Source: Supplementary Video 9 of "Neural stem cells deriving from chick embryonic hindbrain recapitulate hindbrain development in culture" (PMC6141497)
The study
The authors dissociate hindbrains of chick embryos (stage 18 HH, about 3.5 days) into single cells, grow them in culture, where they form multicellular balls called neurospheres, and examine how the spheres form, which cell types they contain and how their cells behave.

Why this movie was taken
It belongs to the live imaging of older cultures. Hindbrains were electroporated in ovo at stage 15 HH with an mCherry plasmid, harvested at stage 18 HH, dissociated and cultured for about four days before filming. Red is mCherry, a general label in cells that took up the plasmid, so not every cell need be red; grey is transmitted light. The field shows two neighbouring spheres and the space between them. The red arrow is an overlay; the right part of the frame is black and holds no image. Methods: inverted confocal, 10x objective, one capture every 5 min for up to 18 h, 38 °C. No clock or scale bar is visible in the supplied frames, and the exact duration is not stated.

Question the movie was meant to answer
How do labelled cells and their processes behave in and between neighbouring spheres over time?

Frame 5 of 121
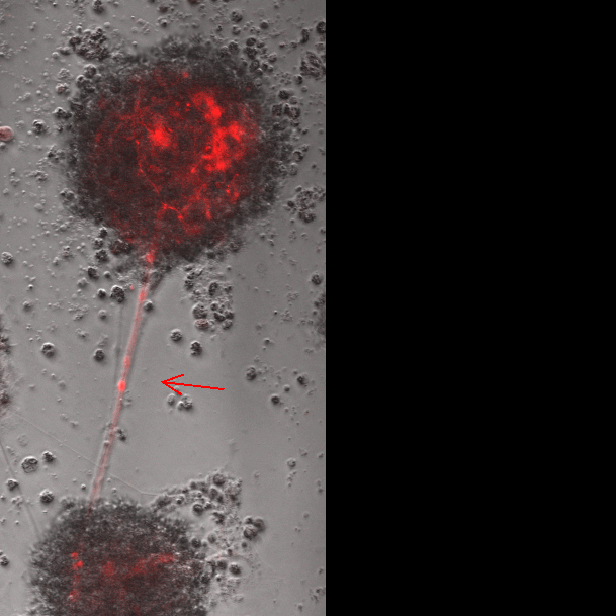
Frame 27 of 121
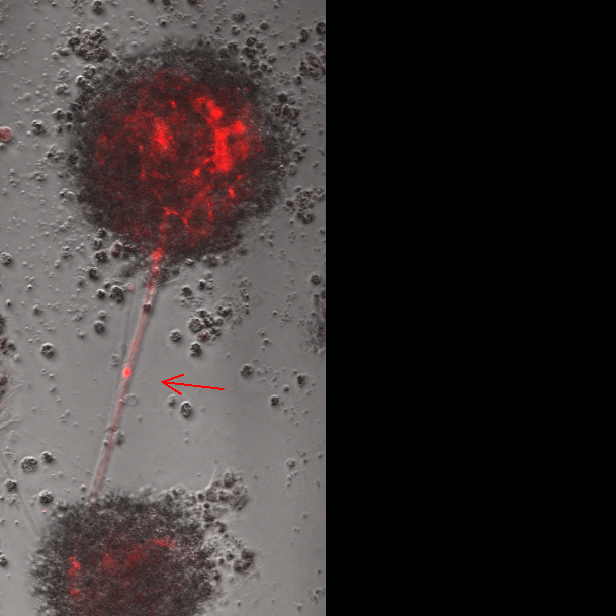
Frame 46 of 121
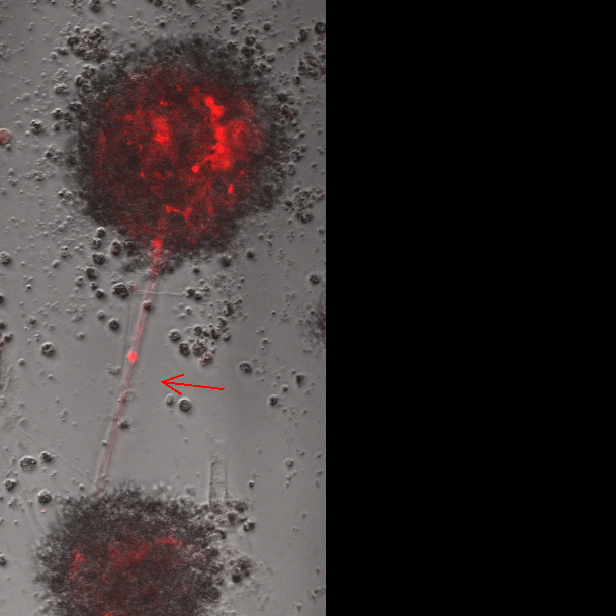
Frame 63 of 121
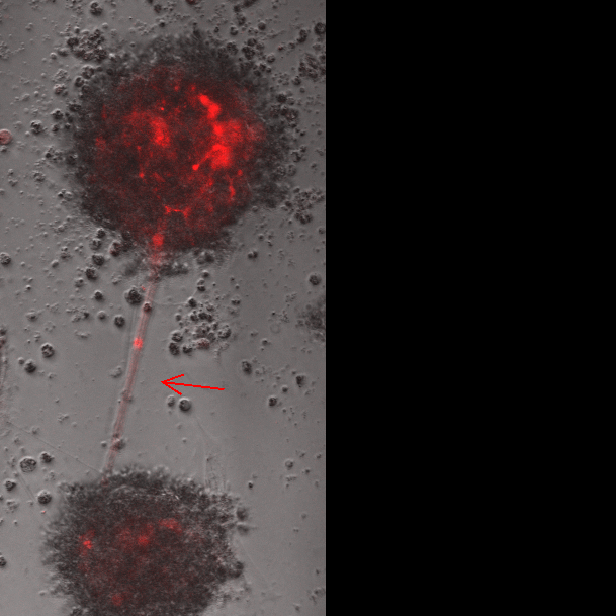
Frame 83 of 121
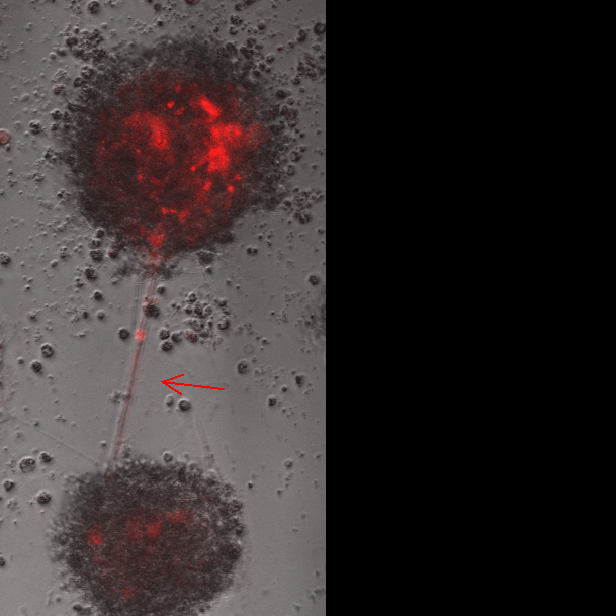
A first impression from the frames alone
Fascicle shortens almost entirely on the side of the brighter sphere and carries the 'migrating' body with it. Seen: the mCherry-rich body advances toward the brighter sphere, and the nearest fainter labelled bodies on both sides keep nearly the same spacing to it. The stretch ahead of the body shortens by about half, while the stretch behind keeps about its length. Inference: labelled axons are reeled in at or inside the brighter sphere, and the body is towed rather than crawling. This differs from the caption's reading of a cell migrating on the cable. If right, some apparent migration between neurospheres would be bulk axon movement.

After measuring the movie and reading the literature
A "migrating cell" mostly moves with its cable
In the one cable filmed, a bright body that the paper describes as a cell migrating between two balls of chick hindbrain cells keeps step with other labelled marks on the cable, so most of its travel looks like the labelled strand being drawn along, and the body fades out on the cable before reaching the ball.

This is one body on one cable in one movie. No other movie opened shows such a cable (0 of 5), and the deciding tests, a nuclear marker and bleached stripes, cannot be run on these files. An independent test on unmarked label between the beads was inconclusive: 14 of 166 windows beat the null, and 10 of those 14 matched the body.

The movie shows two chick hindbrain neurospheres joined by a straight mCherry-labelled cable with a brighter body on it. The paper says a cell migrates along it. Does the body move along the cable, or does the cable carry it?

Debris drifts about 1 px or less along the cable and the upper sphere's bulk is still. Against that, the body rests until frame 15 and then advances 52 px by frame 83. All three other marks on the free cable advance with it, by 50 to 59 px, in each of three phases. Five of five marks share its speed changes above time-shifted controls. In frames 55-65 the lower sphere jumps about 19 px the same way. A static cable does not predict this. I conclude that most of this body's travel is with the labelled strand; two of the three free-cable marks are faint, so I hold this at 0.8.

The first reader's geometry is only partly right. The stretch ahead shortens by 22% between labelled marks and by roughly 40% to the visible margin. The span to the lower sphere grows by about 15%. The idea of reeling in at the brighter sphere is weaker still: in frames 65-85 both marks at its margin stand still while the body moves 8.5 px, so that shortening is in the exposed cable. The anchor also moved the opposite way before frame 15. An unlabelled feature lags the body late on, so the whole fascicle is not shown to move. What pulls, and where, is untested.

From frame 84 label behind the body disappears and the body disperses at y about 330. It does not reach the sphere as a body. Figure 3C's 8 h arrow nevertheless marks the sphere margin, where label was present from frame 1. Tuj1-positive bundles at spheres (Fig 4Ac) fit an axonal cable.

Axon bundles that contract and move aggregates are known (PMC10999686). What remains new is one tracked example in which a reported migration is largely movement of the cable's labelled strand.

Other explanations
1) Cell crawling on a static cable (paper's reading). For: cell-sized body; a nucleated cell sits on a fixed cable in Fig 3Ce,f; unmarked texture test inconclusive. Against: 3 of 3 free-cable marks move with it; the lower sphere shares its f55-65 burst. 0.08.
2) One bipolar cell moving with its own process tips (beads at about +/-28 px). For: near-constant bead spacing; m3 stops in f65-85 while the beads and body go on. Against: b1, 75-80 px behind, follows in all phases; m3 and b2 share the earlier bursts. 0.1; a small active component is not excluded.
3) Push from the lower sphere. Against: span behind lengthens, cable straight, body moves 32 px by f55 while the lower sphere's grey shell moves about 4 px. 0.02.
4) Drift or splicing. Against: debris. <0.01.
5) Retraction of labelled neurites sliding past other strands before they break. For: slip past an unlabelled feature, label break at f84-92. A variant of the preferred account, not separable from bundle contraction here.

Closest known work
Nearest, opened: PMC10999686. Rat cortical aggregates joined by bundled axons; bundles contract, move the aggregates together and stretch other axons. It also reports cell migration along the tracts. Differs: engineered gel columns; the passages read do not track bodies against the bundle. Left as new: marks tracked on one cable show that a reported 'migrating cell' moves with it.
PMC3222678 (opened): clusters linked by straight fasciculated neurites; proposes that tension drags neighbours closer. Differs: model and soma tracking.
PMC5561127 (opened): zebrafish placode cell bodies displaced passively with tethered axons. Differs: proposed compression by neighbours, in vivo.
PMC5544698, PMC3823856 (abstracts only): bulk translocation of axonal material in growing axons. PMC5478281 (abstract only): tension-driven zippering.
Seven searches found no paper that recasts migration between neurospheres as axon towing.

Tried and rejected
Drift or stage motion. Unmarked-texture velocity: inconclusive, 14 of 166 windows above null; the earlier texture windows often included beads, so they are not independent of the marks. Grey-texture velocity: dominated by dish-fixed debris. Automatic upper-sphere edge: unstable, not used. Mark m2: jumped onto the anchor, discarded. Unlabelled feature before about f60: contaminated by the body, not used. Bulk phase correlation of red in the lower sphere: noisy. Recoil on label loss: the bead ahead moves only about 1 px per frame, so no fast snap was resolved.

